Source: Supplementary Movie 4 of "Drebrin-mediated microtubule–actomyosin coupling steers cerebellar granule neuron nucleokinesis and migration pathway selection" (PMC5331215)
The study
The authors culture granule neurons from the cerebellum of 7-day-old mice, in conditions that mimic migration along glial fibres, and film them to ask how the actin and microtubule cytoskeletons work together when a neuron moves. Their entry point is drebrin, a protein that binds actin filaments and microtubule plus ends.

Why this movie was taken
It is part of the basic description of where drebrin sits in living neurons; no inhibitor or gene silencing is described for it. The neuron expresses EGFP-UTRCH-ABD (green, reports f-actin) and drebrin E-2xKO1 (red, reports drebrin); overlap looks yellow or orange. It is a single-panel lattice light-sheet movie, deconvolved, each frame a maximum intensity projection through the whole depth of the cell (0.2 µm steps). Stacks were taken every 17 s; 154 frames, no clock printed. Scale bar 2 µm. Cultures in this series were imaged 18–24 h after transfection. No structure is labelled in the frames.

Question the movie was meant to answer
Where are f-actin and drebrin in a migrating neuron, and does either distribution change over time, relative to the other and to movement of the cell body?

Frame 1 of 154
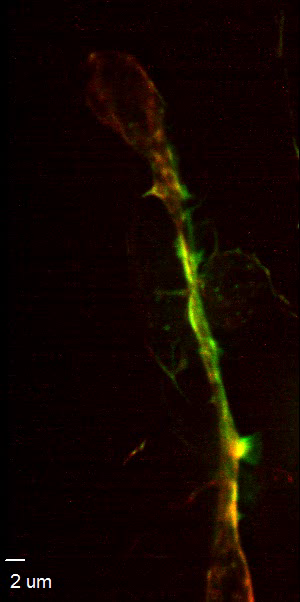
A cerebellar granule neuron migrates by extending a leading process and then moving its nucleus and cell body into it, in steps. Work on these cells places dynamic actin and myosin II in the proximal leading process, where they are thought to help pull the soma and centrosome forward, while microtubules link the centrosome, nucleus and process. Drebrin binds actin filaments and microtubule plus ends, so it could couple the two systems. Microtubules are unlabelled here; the movie can show only whether drebrin and f-actin share sites, and whether either shifts as the soma moves.

At the start, f-actin is concentrated in the slender process rather than around the rounded cell body, whose dark interior is probably the nucleus. Drebrin outlines this soma faintly and mixes with f-actin in the tapering neck and small spiky protrusions. Along the mid-process f-actin dominates, mostly at the edges, as expected for cortex. Farther along, a side protrusion fans out as an f-actin-rich, lamellipodium-like sheet, with drebrin concentrated at its base, so the two overlap there but are not identical. Beyond it the process widens into a drebrin-edged swelling cut off by the field, perhaps a second soma. One frame cannot give the direction of migration or settle which cell owns which segment.

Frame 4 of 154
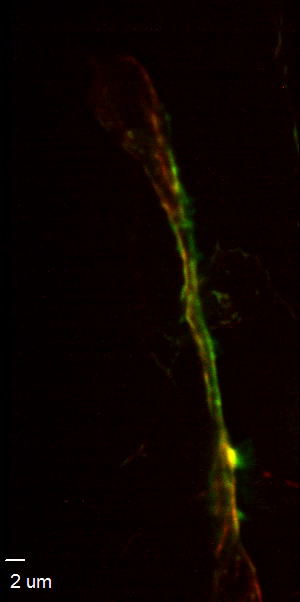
Over about 51 s the neuron remodels the actin along its process faster than it moves its soma, which stays nearly in place. At the neck, the spiky side protrusion carrying both f-actin and drebrin is pulled in by the second frame and does not return, leaving a smoother outline. Along the mid-process, the thick f-actin-rich patches thin out and drebrin-containing strands run beside a narrower f-actin edge. Rapid actin turnover or bundles shifting within the process could explain this.

The fan is steadier: its f-actin sheet keeps changing shape while the patch at its base, rich in both proteins, persists and becomes narrower along the shaft. Drebrin may be held on denser or bundled filaments there, with the thinner sheet turning over beyond it, though the greater thickness of the shaft could exaggerate that contrast. The soma outline fades along with much of the field, so I would not read that as drebrin leaving it.

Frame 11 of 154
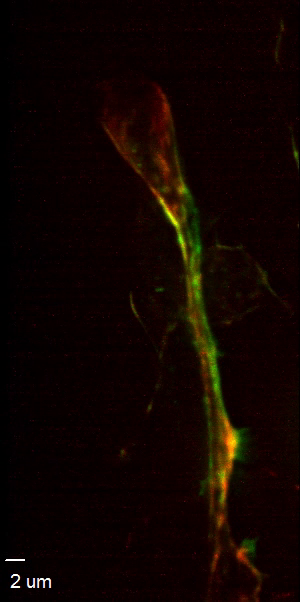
The neuron now moves its soma: over about 2 min the cell body advances roughly 2 µm into the process, making this the leading process, while its leading side narrows from a rounded outline into a funnel. As it advances, a long bundle rich in f-actin and overlapping drebrin strengthens along one side of the neck. Tapering with actin ahead of the soma suggests traction from the proximal process, probably driven by actomyosin, though myosin is unlabelled and a push from the rear is not excluded.

The fan's base shifts slightly back toward the soma, so this stretch of process shortens from both ends, as expected under tension. Its shared patch spreads along the shaft beside a smaller f-actin sheet. Farther out, a small f-actin spike moves distally and becomes a second sheet, again with drebrin at its base, which strengthens that arrangement. The distal swelling shows mainly two drebrin-edged walls with dim drebrin signal between them, so it could be a fork or the outline of another soma.

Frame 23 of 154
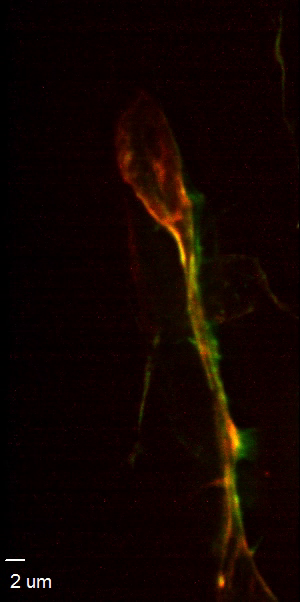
The soma continues forward more slowly, roughly 2 µm in 3.4 min, and its front fills out, turning the funnel into a compact ovoid. Before this, the neck extends a thin f-actin veil on one side, which then disappears as a small drebrin-edged bulge forms at the front of the soma. The bulge smooths away, leaving a curved bundle carrying both proteins from soma to process. The veil may be brief cortical remodelling, and the bulge cell contents pressed forward by contraction; neither force is visible.

The fan's base moves by only about 1 µm while the soma approaches, so it could be an adhesion site that the process pulls against. Its f-actin sheet and drebrin-rich base persist together, whereas the second sheet collapses to a spike and its drebrin patch disperses. Just beyond the fan, a thin drebrin-containing strand with little f-actin shows on both sides of the process and was already faintly there at the start, so it is probably a fine neurite of another cell crossing it. The overall balance of the two signals swings between frames, so only local differences are meaningful.

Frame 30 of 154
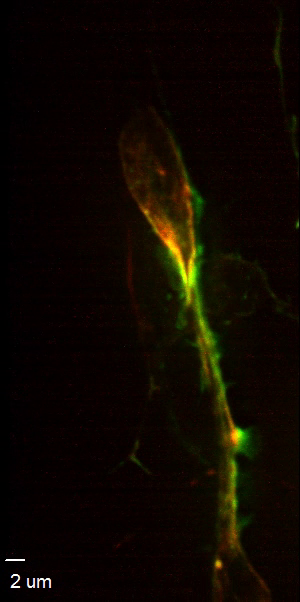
The neuron now draws the front of its soma into the proximal process. Over about 2 min the rear advances roughly 2 µm, while the point where the two drebrin- and f-actin-rich walls of the neck meet moves about 2–3 µm, so the compact ovoid lengthens into a teardrop. The drebrin band crossing the soma front is gone within one frame, and the neck then widens. This fits forward traction with the neck yielding as cell contents, perhaps the nucleus, enter it, though a push from behind remains possible.

Drebrin gathers into a broad patch along one wall of this funnel, continuous with the f-actin-rich bundle at its tip. On the opposite flank, an f-actin veil lies outside a drebrin-containing wall, again suggesting that drebrin favours bundles over thin protrusive sheets. A small f-actin protrusion beside the patch extends and retracts within a minute. The fan's base stays put as the soma closes in, consistent with an anchor.

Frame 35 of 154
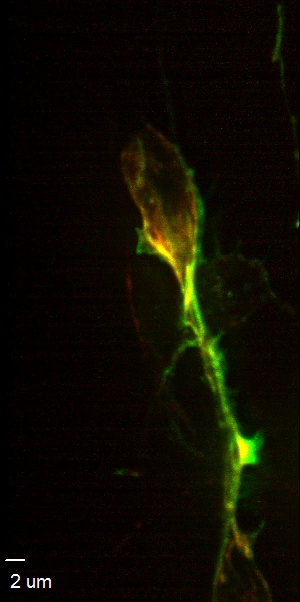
The neuron keeps bringing up its rear while the front of its soma stalls. Over about 85 s the rear advances roughly 2 µm, at least half of it in the last 50 s, but the meeting point of the neck walls barely moves, so the teardrop shortens and one flank bulges into a shoulder. The nucleus may be held up at the narrow neck while the rear contracts or is pulled in, but neither nucleus nor force is visible.

At that shoulder, an f-actin veil spreads, collapses to a spike and spreads again outside the wall, while drebrin stays broadly along its inner side. The two proteins continue to overlap in the neck bundles.

The fan's base shifts about 1 µm away from the soma as its sheet enlarges, so it is not the fixed anchor I suggested; it may be re-forming farther along, with drebrin still at its base. A thin side branch near the neck becomes clearer, while the forked tip that seems to belong to it collapses.

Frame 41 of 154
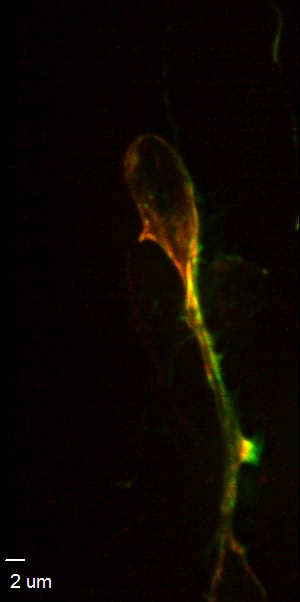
The soma's forward movement has slowed to a near pause. Over about 102 s its rear advances roughly 1 µm and rounds from a point into a smooth dome, while the meeting point of the neck walls shows no lasting advance. The teardrop therefore shortens slightly again, as if the rear were settling behind contents still held at the neck.

The clearest molecular change is at the shoulder. Its f-actin veil collapses within about 35 s and a narrow, drebrin-rich hook remains. The fan stays f-actin-rich throughout, so this is more than the swing in overall signal balance. Drebrin may have bound filaments bundled as the veil folded, or the cortex it coats may have been left as a tether; these frames cannot separate the two.

The side branch near the neck grows fainter as f-actin signal drops in general but can still be traced, so it has probably not retracted. The fan holds its new position. Farther out, the swelling's two drebrin-edged walls diverge around dim material, which suits the outline of a second soma better than a fork.

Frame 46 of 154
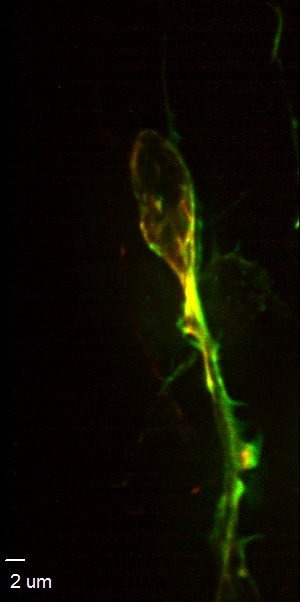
The neuron holds its soma in a pause while it remodels actin along the leading process. Over about 85 s the rear makes no further advance, and may slip back by up to 0.5 µm, while the neck walls meet at nearly the same place. The shoulder hook is drawn in within about 35 s, leaving a smoother flank with overlapping f-actin and drebrin, so it was short-lived.

Just ahead of the soma, f-actin and drebrin remain together in the neck bundles. Below these, a small f-actin veil grows from one flank, with a drebrin-containing strand along its inner side, repeating the fan's arrangement. Bundling could be reinforcing the neck before another advance, but no such advance is visible yet.

The fan's drebrin-rich base persists and shifts slightly distally, while f-actin-rich veils appear along the shaft beyond it. The side branch near the neck becomes easier to see at the same place, along with f-actin generally.

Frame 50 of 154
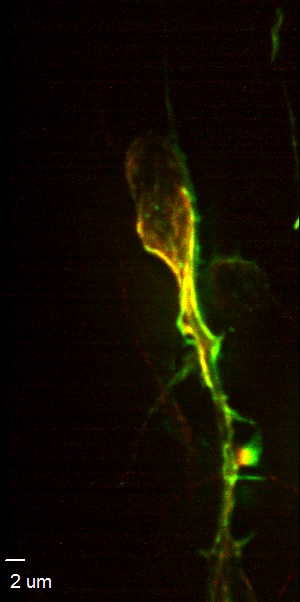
The neuron keeps its soma paused over about 68 s while the cell body divides into two zones. The rear 6–7 µm is dim, probably the nucleus, whereas the part facing the neck contains more f-actin and drebrin, with a fairly sharp border between them. In these neurons an actin-rich cytoplasmic dilation widens ahead of the nucleus before the soma moves (PMC4289176), and this front zone could be that compartment, though no organelle is labelled. The neck walls meet at nearly the same place and the rear shows no clear advance. The flank just behind the neck becomes an angular shoulder edged by a strand carrying both proteins.

In the neck, the solid f-actin and drebrin bundle resolves into two strands with a gap between them. This may be the neck opening, but no cell contents visibly enter. Opposite the small veil, a pointed f-actin-rich protrusion grows.

Farther out, the f-actin veils beside the shaft thin away within about 35 s, and a straight f-actin spike of about 3 µm appears just beyond the fan. The fan's drebrin-rich base stays put through this turnover, consistent with a more stable actin structure than its surroundings.

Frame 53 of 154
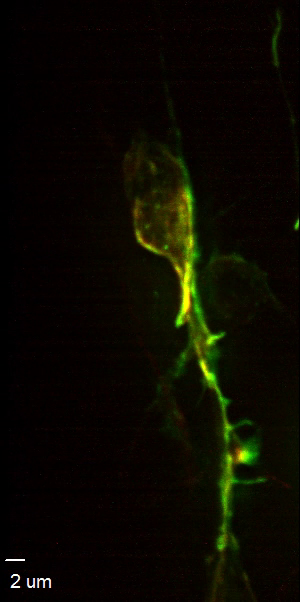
The neuron keeps its soma paused over about 51 s, but folds the small veil on the neck's flank into a stout bundle. The veil's open loop first fills with drebrin, then within about 35 s becomes a narrow rod carrying both proteins, with a free, f-actin-rich tip poor in drebrin. That repeats the collapse that left the shoulder hook and strengthens the idea that drebrin coats filaments as they are bundled, while newer actin at the tip stays largely bare. Opposite it, the pointed protrusion sharpens into a short f-actin spike.

The neck walls still meet at nearly the same place and the dim rear shows no clear advance. The shoulder rounds slightly but keeps its place and its edge rich in both proteins, so the front of the soma stays wide where it meets the narrow neck.

The fan's sheet widens and reshapes around its persistent drebrin-containing base, and the spike beyond it persists. Where the process meets the distal swelling, small side protrusions withdraw, leaving an f-actin-rich knob.

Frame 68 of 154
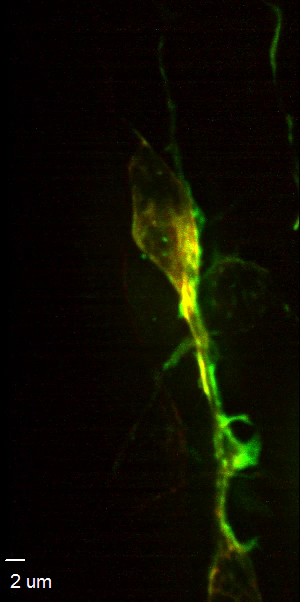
The neuron ends its pause by pushing or pulling the soma front into the neck again. Over about 4.3 min the neck walls' meeting point moves roughly 1.5–2 µm forward, mostly in the second half, while the rear advances less and tapers to a point with a short tether. The shoulder and waist straighten into a spindle, as expected if the cell is stretched from the front. Drebrin, overlapping f-actin, broadens along one wall of the soma front and runs into a thick shared neck bundle. The rod folds back against that bundle, while its f-actin-rich tip shortens but still sticks out. Reinforcement before advance is plausible, though the order does not prove cause.

The fan changes its earlier pattern: drebrin at its base fades from mid-interval, and its ratio to f-actin falls to roughly half relative to the neck, as the f-actin sheet enlarges and a neighbouring protrusion thickens. Drebrin stays strong at the neck, so this is a local loss. The base was therefore less stable than I suggested, and the sheet can persist with little of it. The distal f-actin knob grows a spike, then shortens to a hook.

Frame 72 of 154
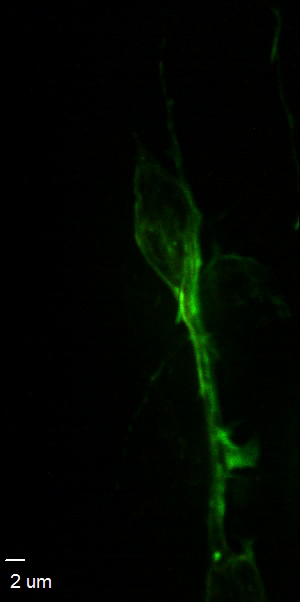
The neuron again slows its soma over about 68 s while actin along the process keeps turning over. The neck walls' meeting point holds nearly still, and the rear shows no clear advance. F-actin strands run in parallel from one wall of the soma front into the neck, as expected of a tension-bearing cable, though tension is not measured.

A little drebrin shows at the inner edge of the fan's sheet, but relative to f-actin it stays at the low level reached before, so the depletion there lasts. The slender f-actin spike beside the fan persists until the last frame, then shortens to a stub within 17 s while the adjacent sheet remains. The thick actin on the side branch thins into a beaded filament, and the shaft beyond the fan straightens.

Drebrin signal then drops out everywhere in one frame, with f-actin also dimmer. That is most likely an imaging fault, not drebrin leaving the neuron.

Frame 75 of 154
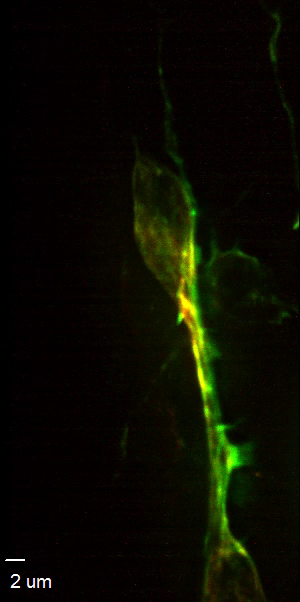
The neuron keeps its soma almost stationary over about 51 s while it extends the actin-drebrin bundle along the process. Drebrin is back within 17 s at the sites it occupied before, confirming that its disappearance was an imaging fault. Its strong stretch now reaches about 4 µm farther from the soma than just before the fault, and f-actin strengthens there with it, so filaments and drebrin are probably being added or bundled together. Drebrin is still densest where the soma narrows into the process, along one wall of the shaft. The opposite wall is mostly f-actin and bears small veils and spikes poor in drebrin, so the two sides differ: one is bundled and probably load-bearing, the other more protrusive. The neck walls' meeting point barely advances.

The spike beside the fan re-extends in one frame, then becomes stubbier as f-actin gathers at its base. The fan's sheet draws back toward the shaft and its inner part condenses, with some drebrin at the inner edge, consistent with drebrin marking consolidated rather than newly spread actin.

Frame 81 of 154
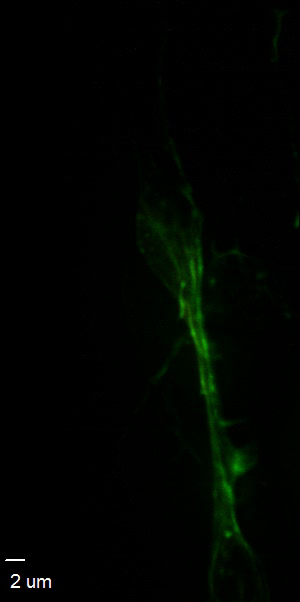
The neuron still holds its soma nearly stationary over about 102 s and goes on extending the actin-drebrin bundle. Within about 35 s the strong stretch reaches some 4 µm farther along one wall and then holds, with f-actin rising alongside drebrin, while the compact convergence in the neck draws out and a darker gap opens between the two walls. By the fifth interval a shared patch has brightened inside the soma front. This may be the neck loosening and its bundle lengthening ahead of a move, or strands shifting sideways; the rear narrows slightly, but no clear advance follows. Drebrin also overlaps f-actin at the base of the small veil on the opposite wall, so the two sides differ less strictly than I suggested.

The side branch near the neck fills from scattered beads into a continuous f-actin strand, thickest near the shaft, so actin is probably being assembled or moved into it. The fan's sheet condenses toward a knob.

In the last frame drebrin vanishes everywhere at once, probably the same imaging fault; f-actin strands still splay from the neck over the soma front.

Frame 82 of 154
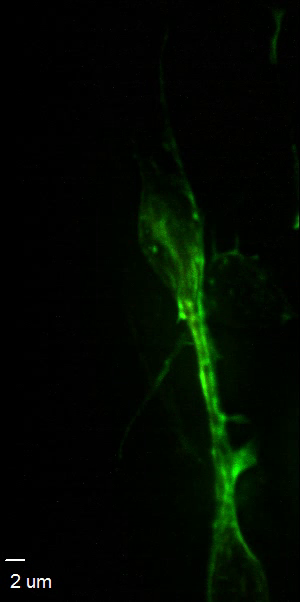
The neuron holds its soma still over these 17 s while f-actin rearranges at a few points along the process; the neck and soma outline barely move. Drebrin returns only faintly, mainly between the f-actin-rich walls of the neck and inside the soma front. Its return at familiar sites supports an imaging fault, but the signal is too weak to compare amounts.

The fan's rounded f-actin knob becomes an angular wedge broadly joined to the shaft, so its condensation was not a steady withdrawal; local polymerisation may be spreading it again. The f-actin strand on the neck's flank shortens into a compact, pointed stub, while the spike beside the fan keeps its length.

F-actin is brighter nearly everywhere, so the side branch, now traceable for over 10 µm, has probably not grown: its far part was already faintly present. That also weakens my suggestion that actin was being added to it. A thin trailing process behind the soma is likewise revealed rather than newly formed.

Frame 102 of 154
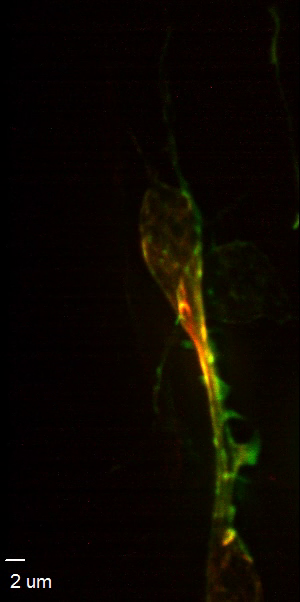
The neuron ends its pause and pulls its soma forward: over about 5.7 min the rear advances roughly 3 µm, most of it within the first half, changing from a point to a blunt edge, and the neck walls' meeting point moves forward by a similar distance. A thin tether carrying both proteins stays behind the rear, then fades, probably a retraction fibre left by a lasting adhesion. The advance comes within minutes of the bundle's extension along the process, an order that fits preparation for traction but is a single case.

Drebrin is again strongest from the soma front into the proximal process. By the last two views it fills much of the neck, exceeding f-actin there, while the spikes, the fan and a new veil on the opposite wall are f-actin-rich. That contrast within single frames cannot be an overall intensity swing. It fits drebrin on bundled actin at the traction site, perhaps also near microtubules, which are unlabelled.

The side branch, steady for most of the interval, loses its outer half within about 70 s, leaving a beaded remnant, probably by retraction. The distal outline is rounded, with patchy drebrin between its walls, again suggesting a second soma.

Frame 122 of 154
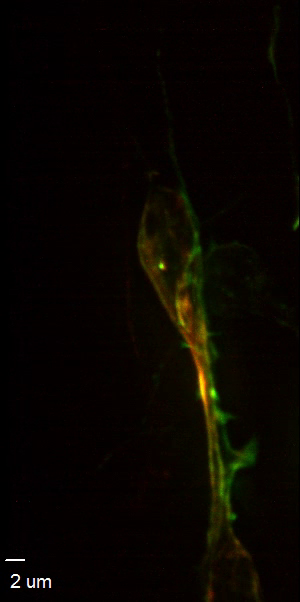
The neuron pauses its soma again over about 5.7 min while it reorganises the actin-drebrin bundle ahead of it. The rear advances by less than about 1 µm. At first both neck walls carry both proteins. Drebrin then concentrates with f-actin in a cable along one wall, and the strongest stretch shifts about 2–4 µm farther along the process. The opposite wall keeps more f-actin, and its broad veils give way to thin, drebrin-poor spikes that shorten by the last view. The neck may be building its next traction site farther forward, but no advance follows yet.

Inside the soma front, a drebrin-rich patch condenses and then persists within an f-actin loop. Behind it the soma is dim for most of its length, so the probable nucleus now lies well forward of where the dim zone sat before the last two moves. The patch could lie near the centrosome, often found ahead of the nucleus in these neurons, but that is unlabelled.

The fibre behind the soma thickens, then is left as a dim remnant. The side branch is traceable to about 9 µm again before fading, so its outer part regrew or had only dimmed. The distal outline stays rounded, supporting a second soma.

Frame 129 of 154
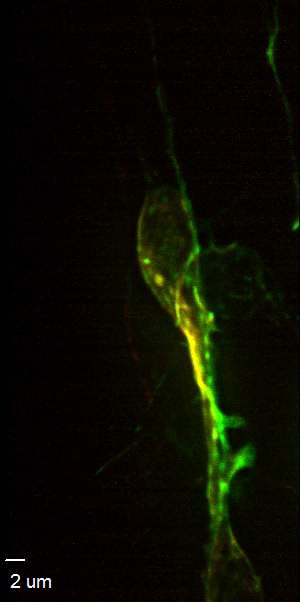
The neuron keeps its soma paused for about 2 min while it rebuilds the neck cable. Neither the rear nor the soma front clearly advances. The stretch where drebrin and f-actin overlap most strongly lengthens and shifts back about 2 µm toward the soma, where it bends onto the funnel wall. This undoes much of the earlier forward shift, so my idea of a new traction site farther along is weakened; the cable may be remodelling in place, with drebrin exchanging along it.

Past the drebrin-rich stretch, f-actin continues across to the base of a side protrusion on the opposite wall. That protrusion goes from wedge to curved finger, then to a spike of roughly 4 µm that shortens and blunts within 17 s, staying drebrin-poor, while the fan folds toward a compact knob.

Inside the soma front, the drebrin-rich patch loosens into looped strands, so it was less stable than I suggested. Bright puncta carrying both proteins change position nearby, perhaps actin-coated vesicles, but they cannot be followed at this interval.

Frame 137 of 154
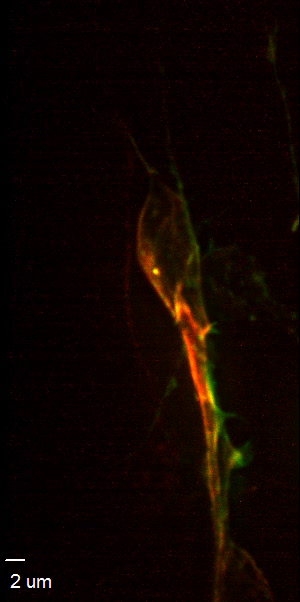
The neuron keeps its soma front nearly still for about 2.3 min while the drebrin domain in the neck broadens. Drebrin starts mainly in a cable along one wall; by the end it spans most of the neck's width and reaches farther down the shaft. F-actin dims everywhere, which exaggerates this, but the fan and outer edge of the opposite wall stay f-actin-rich in the same view, so the regional difference is real. Drebrin may be loading onto consolidating bundles, or the strands may have spread sideways.

On the opposite wall, a small f-actin veil narrows into a spike whose base carries drebrin, again linking veil collapse with drebrin. Farther on, the drebrin-poor finger re-extends to about 4 µm, holds for roughly a minute, then shortens; the fan spreads and condenses.

Inside the soma front, a patch rich in both proteins re-forms, then joins the neck bundle as an arch. The soma's rear changes from a dome to a point with a tether, probably under tension at a lasting adhesion, without net advance.

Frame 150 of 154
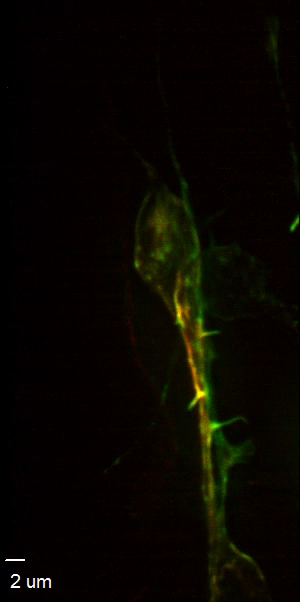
The neuron keeps its soma almost still for about 3.7 min while its neck cytoskeleton reorganises. The broad drebrin domain narrows again to a cable along one wall, so its widening was transient rather than lasting reinforcement. On the opposite wall, a straight bundle carrying both proteins strengthens within about 70 s, then breaks into patches and thins. Drebrin dims overall, but the narrowing also shows where its signal is still clear.

The drebrin-rich wall sprouts a stub that becomes a spike of about 2 µm within about 50 s and then persists. Shorter-lived spikes have come from the same spot several times in the preceding minutes, so this may be a lasting site of actin nucleation on the bundle. The spike's base carries both proteins and its tip is mainly f-actin. A spike could therefore grow from an existing bundle, perhaps helped by drebrin, as well as form by veil collapse. Opposite it, an f-actin wedge sharpens into a curved, drebrin-poor spike of about 3–4 µm.

Inside the soma front, f-actin-rich puncta gather and then disperse, while a loop carrying both proteins remains connected to the neck.

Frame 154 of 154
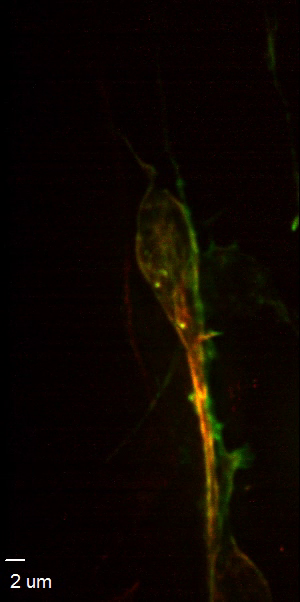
The neuron ends the movie with its soma still paused, though over these 68 s the soma front draws into a longer, smoother taper without clear advance of the rear. Inside it, the f-actin-containing loop gives way to a drebrin-rich patch and a few bright puncta.

The spike from the drebrin-rich wall, which I described as persisting, shrinks to a knob, while its base keeps both proteins. Opposite, the drebrin-poor curved spike is lost within one 17 s step, leaving f-actin lumps. Nearer the soma, an older spike survives as drebrin spreads from its base along the shaft, leaving an f-actin-rich tip. Drebrin brightens generally, but the fan stays f-actin-rich, so drebrin has probably loaded onto existing filaments, perhaps stabilising them.

Across the movie, drebrin overlaps f-actin most consistently from soma front into proximal process, while peripheral protrusions are mainly f-actin. Both rearrange during pauses as well as advances. Their joint extension along the process came shortly before one advance, but later extension brought none, so neither alone predicts soma movement.

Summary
A cerebellar granule neuron moves its soma in steps into a leading process whose proximal part contains f-actin and drebrin bundles, probably a site of actomyosin traction. Here the soma's rear advanced roughly 15 µm in 43 min, very unevenly. More than half came in the first 10 min (frames 1–35), as the round soma became a funnel and then a teardrop. In the pause that followed, the soma showed a dim rear, probably the nucleus, behind an f-actin- and drebrin-containing front (frames 46–57). This resembles the cytoplasmic dilation known to widen ahead of the nucleus in these cells (PMC4289176). The soma front advanced from about 15 to 19 min (frames 53–68), and the rear moved another 3 µm, mostly between about 23 and 26 min (frames 84–93). The last 15 min added under 1 µm.

F-actin veils and spikes formed and collapsed within tens of seconds throughout, including pauses. Drebrin was often absent from thin sheets and present at their bases or in collapsed bundles. Myosin, nucleus, microtubules and force were not visible.

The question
Partly answered. F-actin lines the soma cortex and process and dominates peripheral protrusions. Drebrin overlaps it most consistently from soma front to proximal process (frames 35, 68, 102, 154), but not everywhere: the fan has a drebrin-rich base at first, and from about frame 64 its drebrin relative to f-actin stays at roughly half its level just before, compared with the neck.

Both distributions change. The overlap zone stays ahead of the soma as it advances. During the pause at frames 72–78 its strong stretch extended about 8 µm along the process in under 2 min, f-actin and drebrin together, and the rear then advanced in frames 84–93. Yet the zone also shifted, widened and lengthened in frames 102–154 with no advance. One such sequence in one neuron suggests, but does not show, that the bundle is built before movement. Signal swings, including drebrin dropouts at 72, 81 and 82 and a weak frame 66, limit comparisons of amount, but regional contrasts within a frame are sound.

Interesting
1. Collapsing f-actin veils became drebrin-containing bundles (frames 35–41, 50–53). Drebrin may prefer bundled or older filaments. Moderately sure of the pattern, unsure of the cause, since folding also concentrates signal. Test: faster imaging with fascin and Arp2/3 markers, plus an actin-binding drebrin mutant.

2. The bundle lengthened before the last clear advance (frames 72–93). It may be prepared as a traction cable, or be a chance order. Sure of the lengthening, unsure of its role. Test: many neurons with a nuclear and a centrosome label, asking whether bundle length rises before each nuclear step and whether blebbistatin breaks the link.

3. The distal swelling is probably a second soma, and a thin f-actin fibre behind the migrating soma appears continuous with the drebrin-poor wall. In late frames the process looks like two adjacent strands, with the fan on the drebrin-poor one. That wall, and the fan, may belong to a neighbouring neurite used as a track, weakening my reading of two-sided polarity within one process. The fan stayed within about 3 µm while the soma came roughly 15 µm closer, as a feature of a stationary track would. This is tentative. Test: sparse membrane labelling in different colours, with three-dimensional sections.

